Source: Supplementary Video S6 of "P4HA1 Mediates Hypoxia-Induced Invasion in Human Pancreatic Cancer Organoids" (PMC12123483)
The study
The authors grow organoids from patients' pancreatic ductal adenocarcinomas, embed them in collagen I gel, film them in normal (20%) or low (1%) oxygen, and test whether the collagen-modifying enzyme P4HA1 affects how they invade the gel.

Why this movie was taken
It is the P4HA1-knockdown condition in normoxia; Video S5 is the matching empty-vector control. Organoids were transduced with a lentiviral shRNA against P4HA1 and moved from Matrigel to collagen I. The caption does not say which patient line (PDO4 or PDO11) or which shRNA is shown. Single panel, transmitted light (differential interference contrast, 10x), greyscale, with no fluorescent marker. The methods give one image every 30 min for normoxia, over 3 to 4 days; the file has 176 frames and no clock is visible in the frames supplied. The supplement states a 100 µm scale bar, but none is visible in those frames.

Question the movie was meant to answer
With P4HA1 reduced and oxygen normal, how do the organoid's outline and its border with the surrounding collagen behave over time, and do any cells enter the gel?

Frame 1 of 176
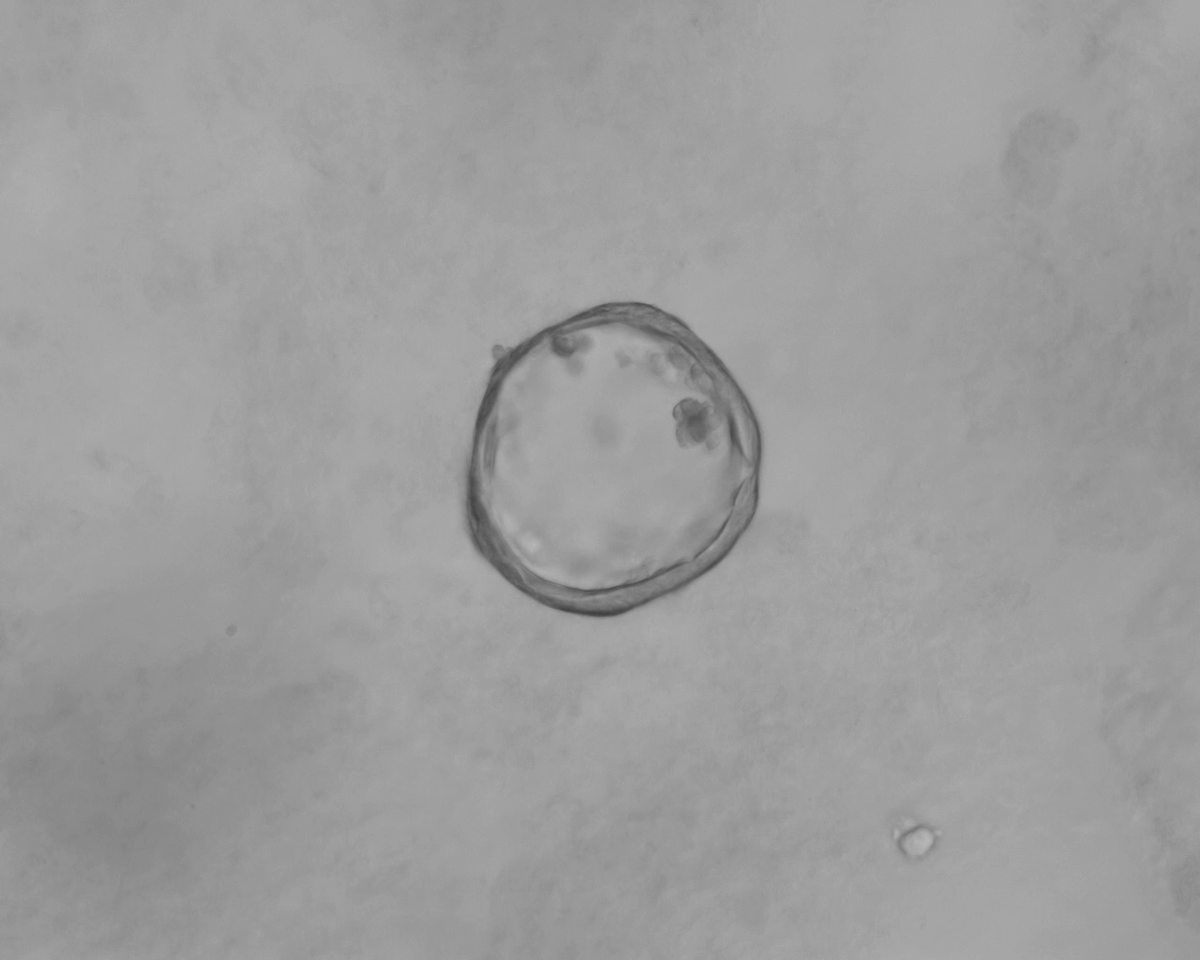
The carcinoma cells have built a hollow cyst: a thin, closed epithelial wall around a large fluid-filled lumen, held in collagen I. In organoids like this, tight junctions and ion transport usually keep the lumen inflated, cell-cell adhesion and cortical actomyosin hold the wall together, and basal integrins grip the matrix. To invade, cells must send protrusions through that basal face, pull on or cut collagen fibres, and then leave singly or as strands.

P4HA1 is a catalytic subunit of prolyl 4-hydroxylase, which hydroxylates prolines on new procollagen in the ER so that its triple helix is stable. The gel supplies ready-made collagen, so knockdown should mainly affect what the tumour cells themselves make and, perhaps, their signalling. The enzyme needs oxygen and is induced by HIF-1 in hypoxia; here oxygen is normal, so the film asks how knockdown cells behave without that drive.

At the start the epithelium is intact and non-invasive. Its outer border is smooth and slightly angular, the wall is thin and probably stretched by lumen pressure, and no strands enter the gel. Rounded clumps inside the lumen are probably shed, dying cells. One tiny bleb-like body sits on the outer surface; whether it is debris or a protrusion cannot yet be told.

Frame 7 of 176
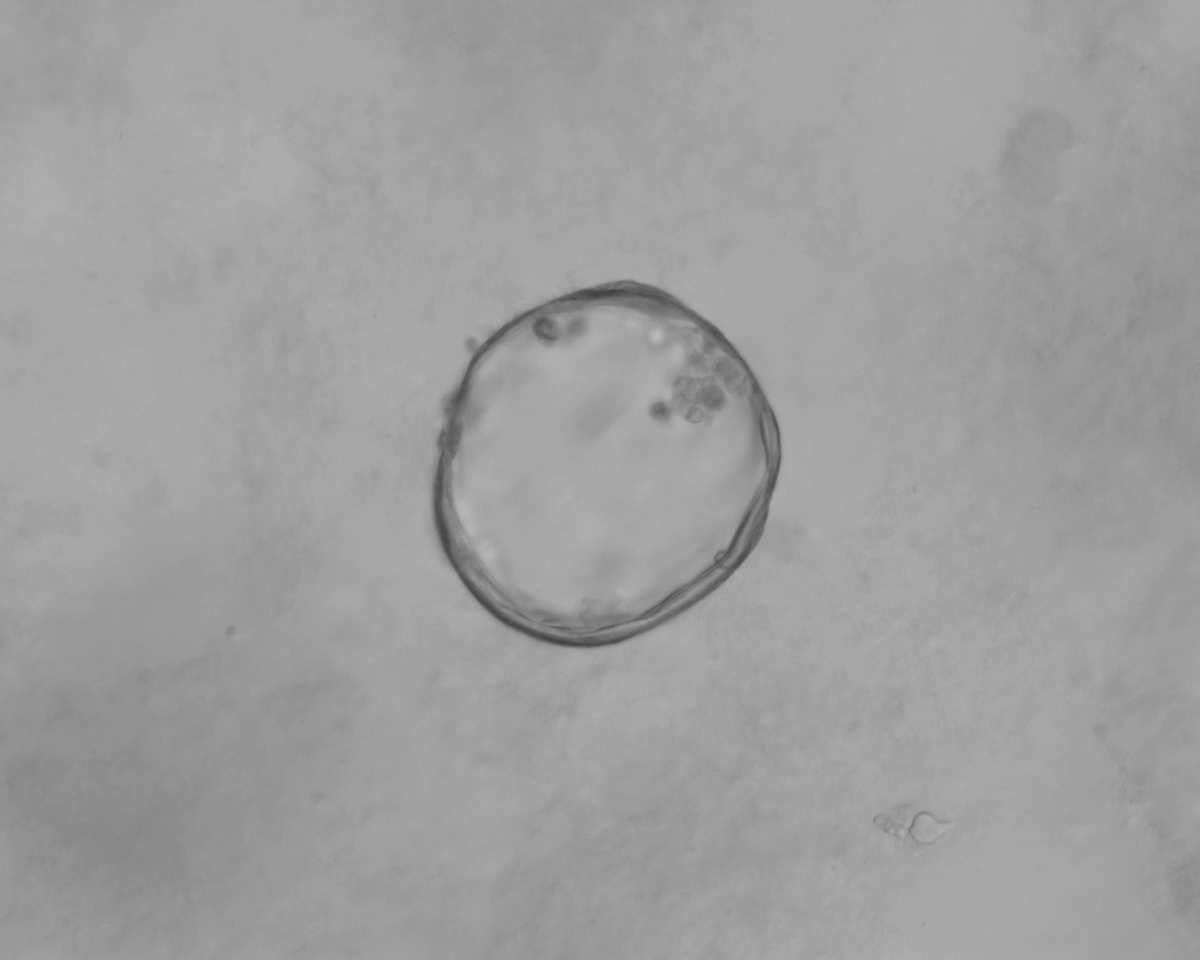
The cyst is inflating: over about 3 h its diameter grows steadily by roughly 17%, which means about 60% more volume if it is near spherical. That is too fast for cell division alone, and the wall thins as the lumen widens, so the epithelium is probably pumping ions and drawing water inward behind sealed junctions, stretching its cells. In other duct-derived cysts, chloride secretion, often through CFTR, drives such swelling. Steady growth without collapse indicates that the barrier holds.

The whole border moves outward, so this is expansion against collagen, not invasion; no strand leaves the wall. The tiny outer body travels with the surface, and a few more small bodies appear along the same flank, either blebs or debris. Inside, the clump loosens into separate rounded bodies, consistent with shed cells.

Away from the organoid, an isolated body, probably a single cell, changes from round to lobed and pointed. It was already there at the start, so it is not an escapee.

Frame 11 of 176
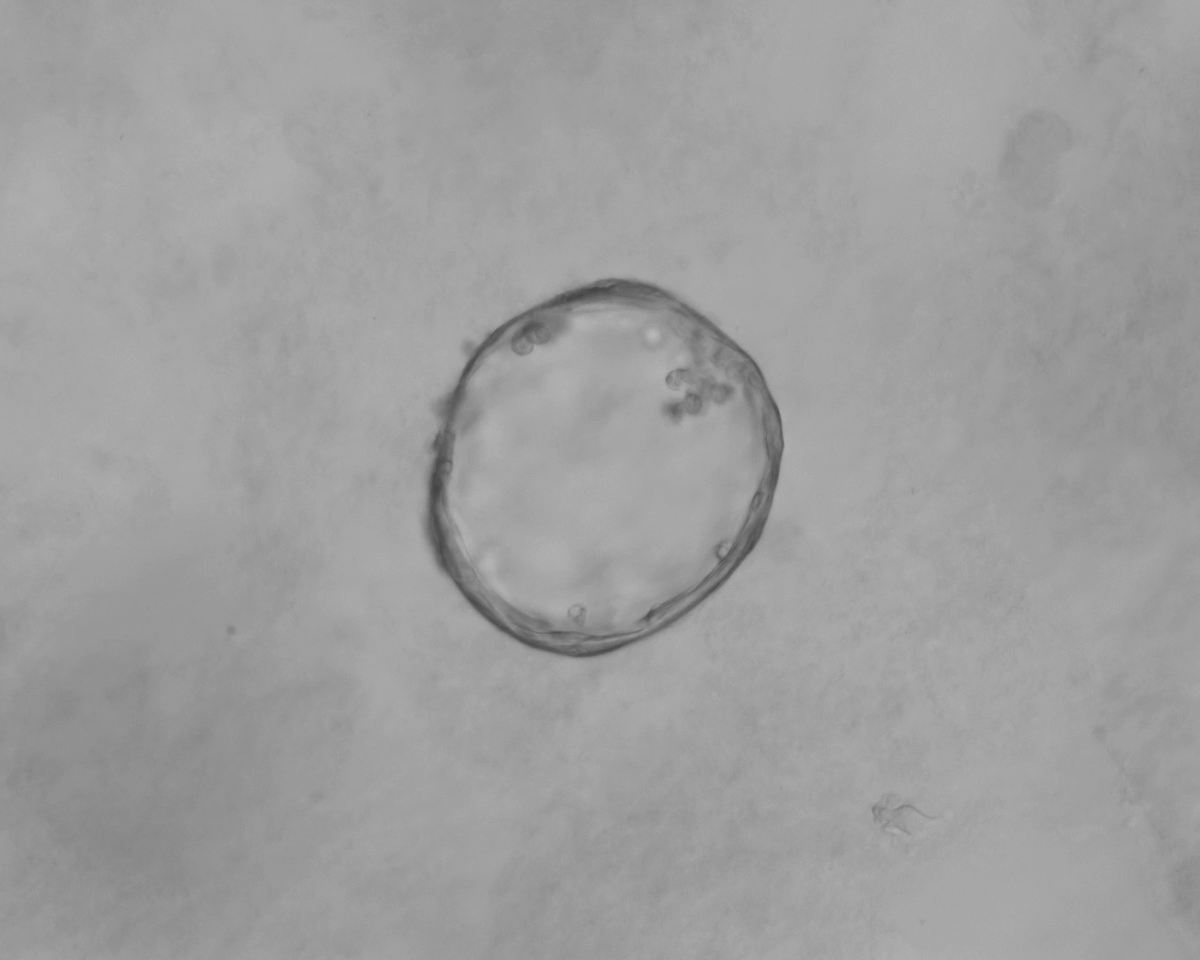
The epithelium keeps inflating its lumen for about another 1.5 h, adding roughly 5–6% to its diameter, then gives some back: within a single 30-min step the cyst narrows by about 3%, or nearly a tenth of its volume if roughly spherical. The wall looks slightly thicker and more angular afterwards. Swelling is slow and this loss is abrupt, which fits stretched junctions leaking briefly, as in other pressurised cysts; actomyosin contraction could help expel the fluid. No rupture site is visible, so the leak is inferred. The earlier statement that the barrier holds without collapse therefore needs qualifying.

Small round bodies now stand out from the luminal face of the lower wall, possibly cells being extruded apically, while the shed clump rearranges and loosens.

The basal border stays closed, and the bodies on the outer flank have not lengthened into strands. The isolated cell has lost its rounded lobe, leaving a thin, wispy process, perhaps from spreading or degeneration.

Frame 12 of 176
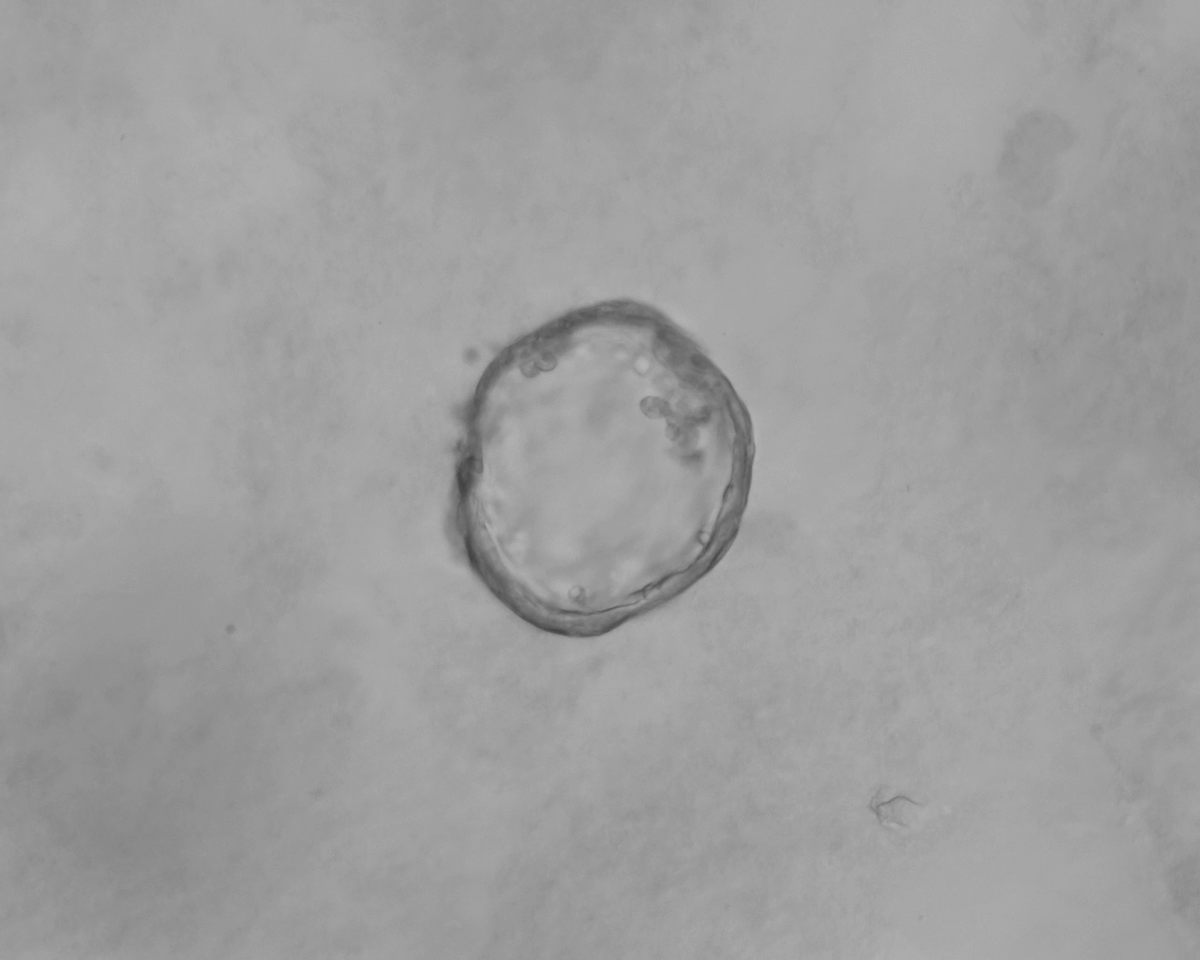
The cyst is now deflating in earnest: within one 30-min step its diameter falls by about 13%, roughly a third of its volume if near spherical, so the small loss before this was probably the start of the same collapse. Secretion took hours to build that volume, so a breach or opened junctions letting lumen fluid escape explains the speed better than slowed pumping. No hole is visible, and the shed clumps stay inside, which argues for a small or brief leak.

As pressure drops, the stretched cells recoil: the wall thickens all round and its luminal face wrinkles along the lower side, where lining is now in excess. Elastic recoil and actomyosin contraction could both contribute.

The basal border withdraws without drawing out strands. One small outer body stays nearly in place as the wall retreats, so it is probably lodged in collagen, left behind rather than migrating; its neighbours move inward with the epithelium.

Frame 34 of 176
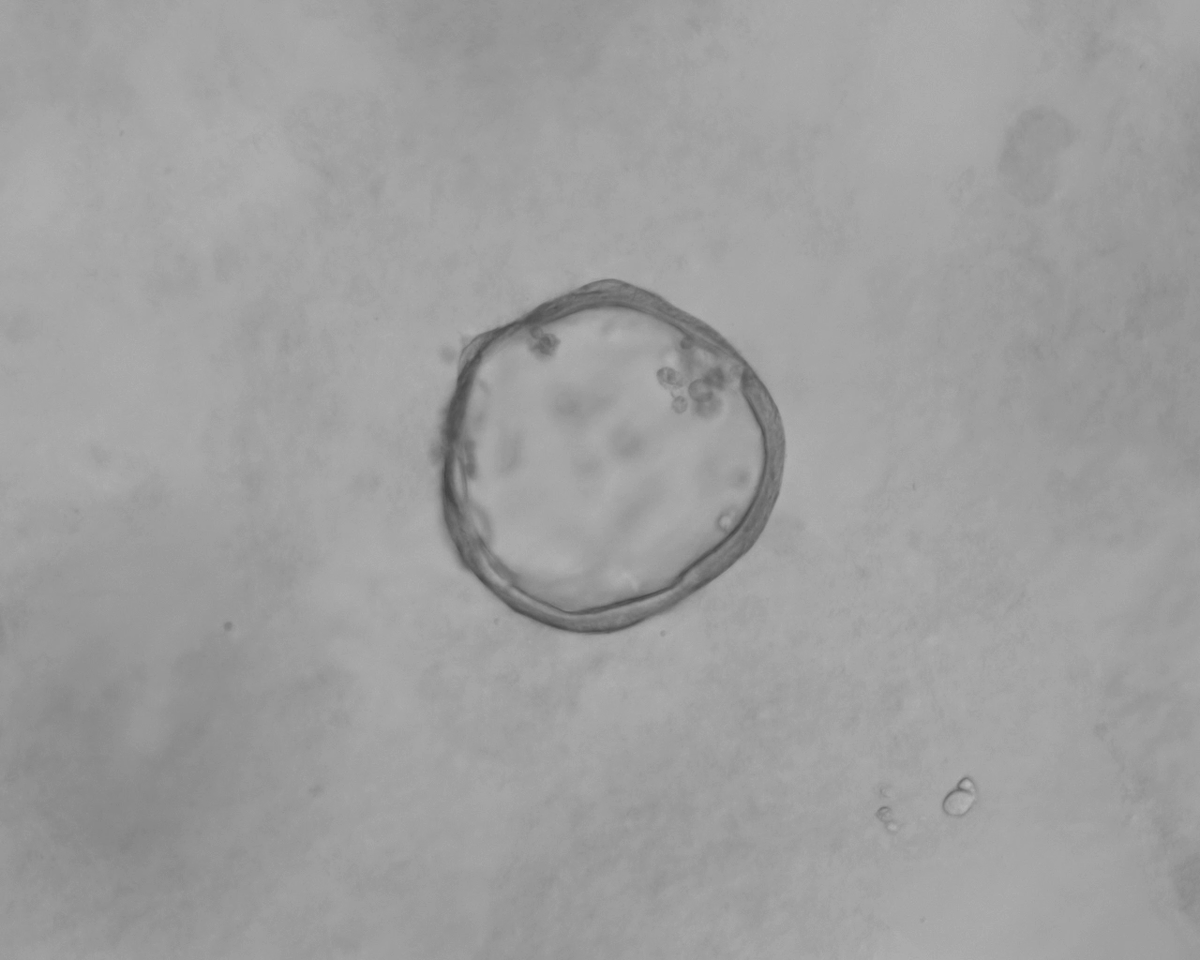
The epithelium has resealed and is refilling its lumen, so the collapse was a reversible leak. Over these 11 h the cyst first shrinks slightly more, then holds its size for about 3.5 h before widening by about 12% over the last 5.5 h (some 40% in volume if near spherical). That is slower than the first inflation, perhaps because secretion is weaker or junctions still leak. During the pause the luminal wrinkles smooth out, probably as cells rearrange to fit the smaller surface; the wall stays thick in places, especially along the top and right flank.

The basal border becomes gently angular but sends no strands into collagen. The outer body left behind earlier stayed put until the returning wall reached it and pushed it outward, supporting passive lodging in the gel.

The isolated cell now looks rounded with a small bleb and has moved away from small vesicle-like fragments, so my degeneration suggestion weakens: it is probably alive and motile, unless another cell came into focus.

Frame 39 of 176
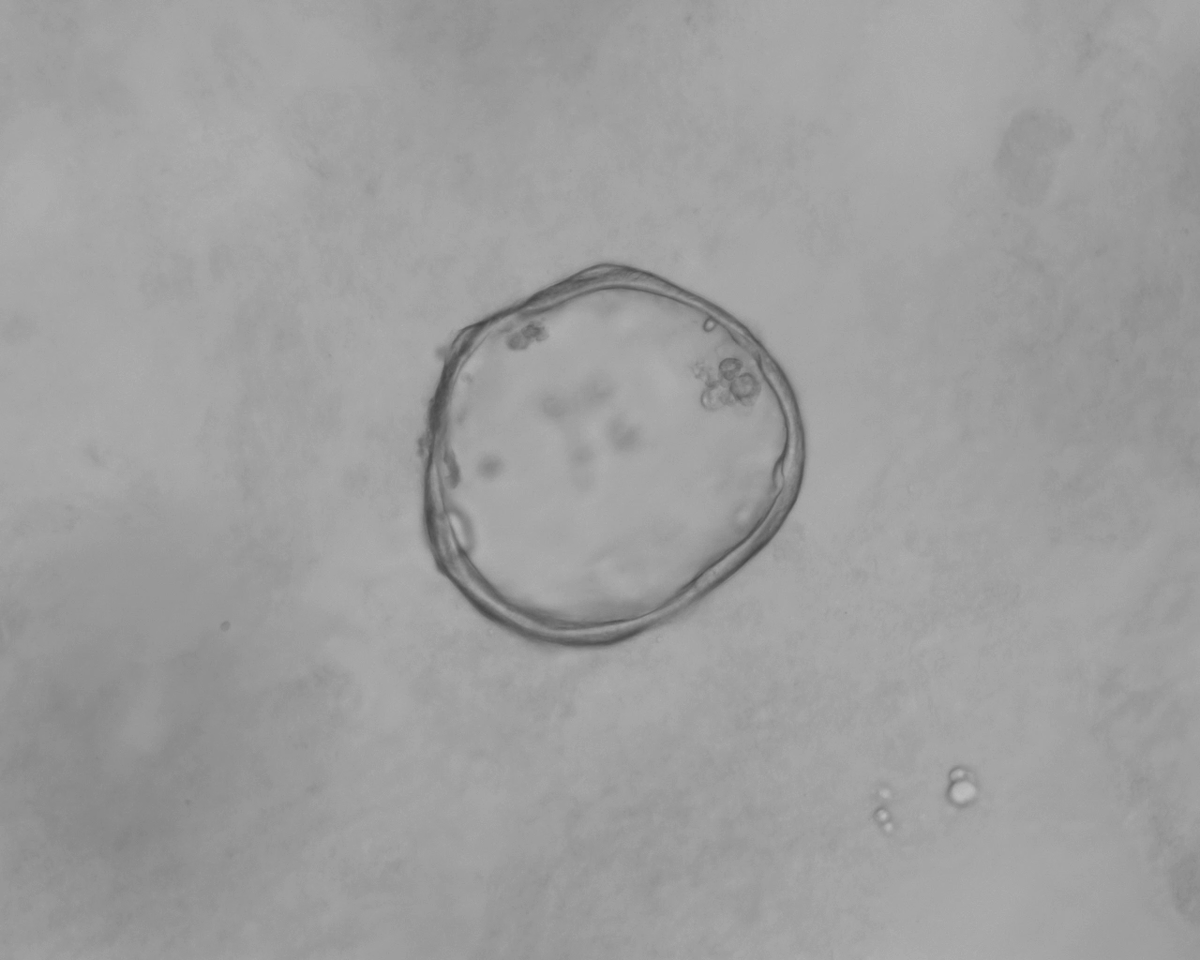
The epithelium is refilling faster than before: over about 2.5 h the cyst widens in small, steady steps by roughly 9%, or about 30% in volume if near spherical. That outpaces the first part of the refill, though not the original inflation. The junctions have probably sealed more tightly, so more of the secreted fluid stays in, or pumping has recovered; the film cannot separate these. The thick stretches along the top and right flank thin and even out, as expected when a fixed amount of tissue spreads over a larger surface.

The basal border advances on all sides without strands, and keeps a few shallow corners, perhaps where cells or collagen resist stretch. A clear, lens-shaped pocket sharpens within the lower left wall, probably a vacuole or trapped fluid. The shed clump moves outward with the nearby wall, so it may be stuck to it, and now includes small vesicle-like bodies, consistent with dying cells.

The isolated cell rounds up with its bleb and barely moves, so my case for motility weakens.

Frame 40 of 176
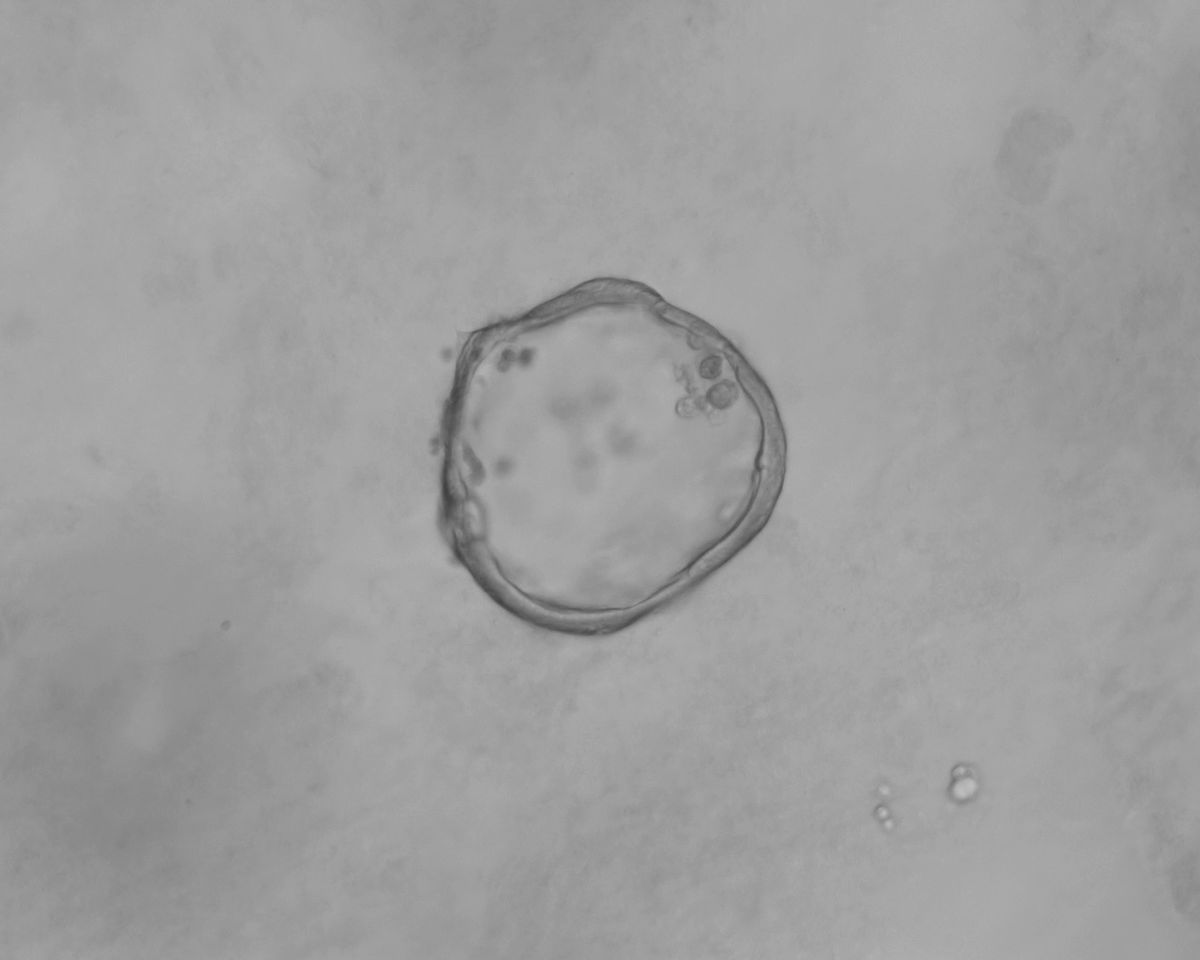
The epithelium has leaked again: within one 30-min step the cyst narrows by about 7–8%, losing roughly a fifth of its volume if near spherical. This comes some 14 h after the first collapse and, adding up my earlier estimates, from a similar peak size. That suggests a cycle in which secretion stretches the wall until junctions give way at some tension, as in other pressurised cysts, though two events cannot prove a threshold. The tighter sealing I proposed was therefore temporary at best.

As tension drops, cells recoil and the wall thickens, most clearly on the right flank and along the top and bottom. No breach is visible, and the shed bodies stay inside.

The basal border retreats without strands. At the upper left corner a faint, pointed tip stays near the former border, probably a tether to collagen stretched by recoil rather than an invasive protrusion. Nearby outer bodies lag slightly behind the retreating wall, suggesting partial anchorage in the gel.

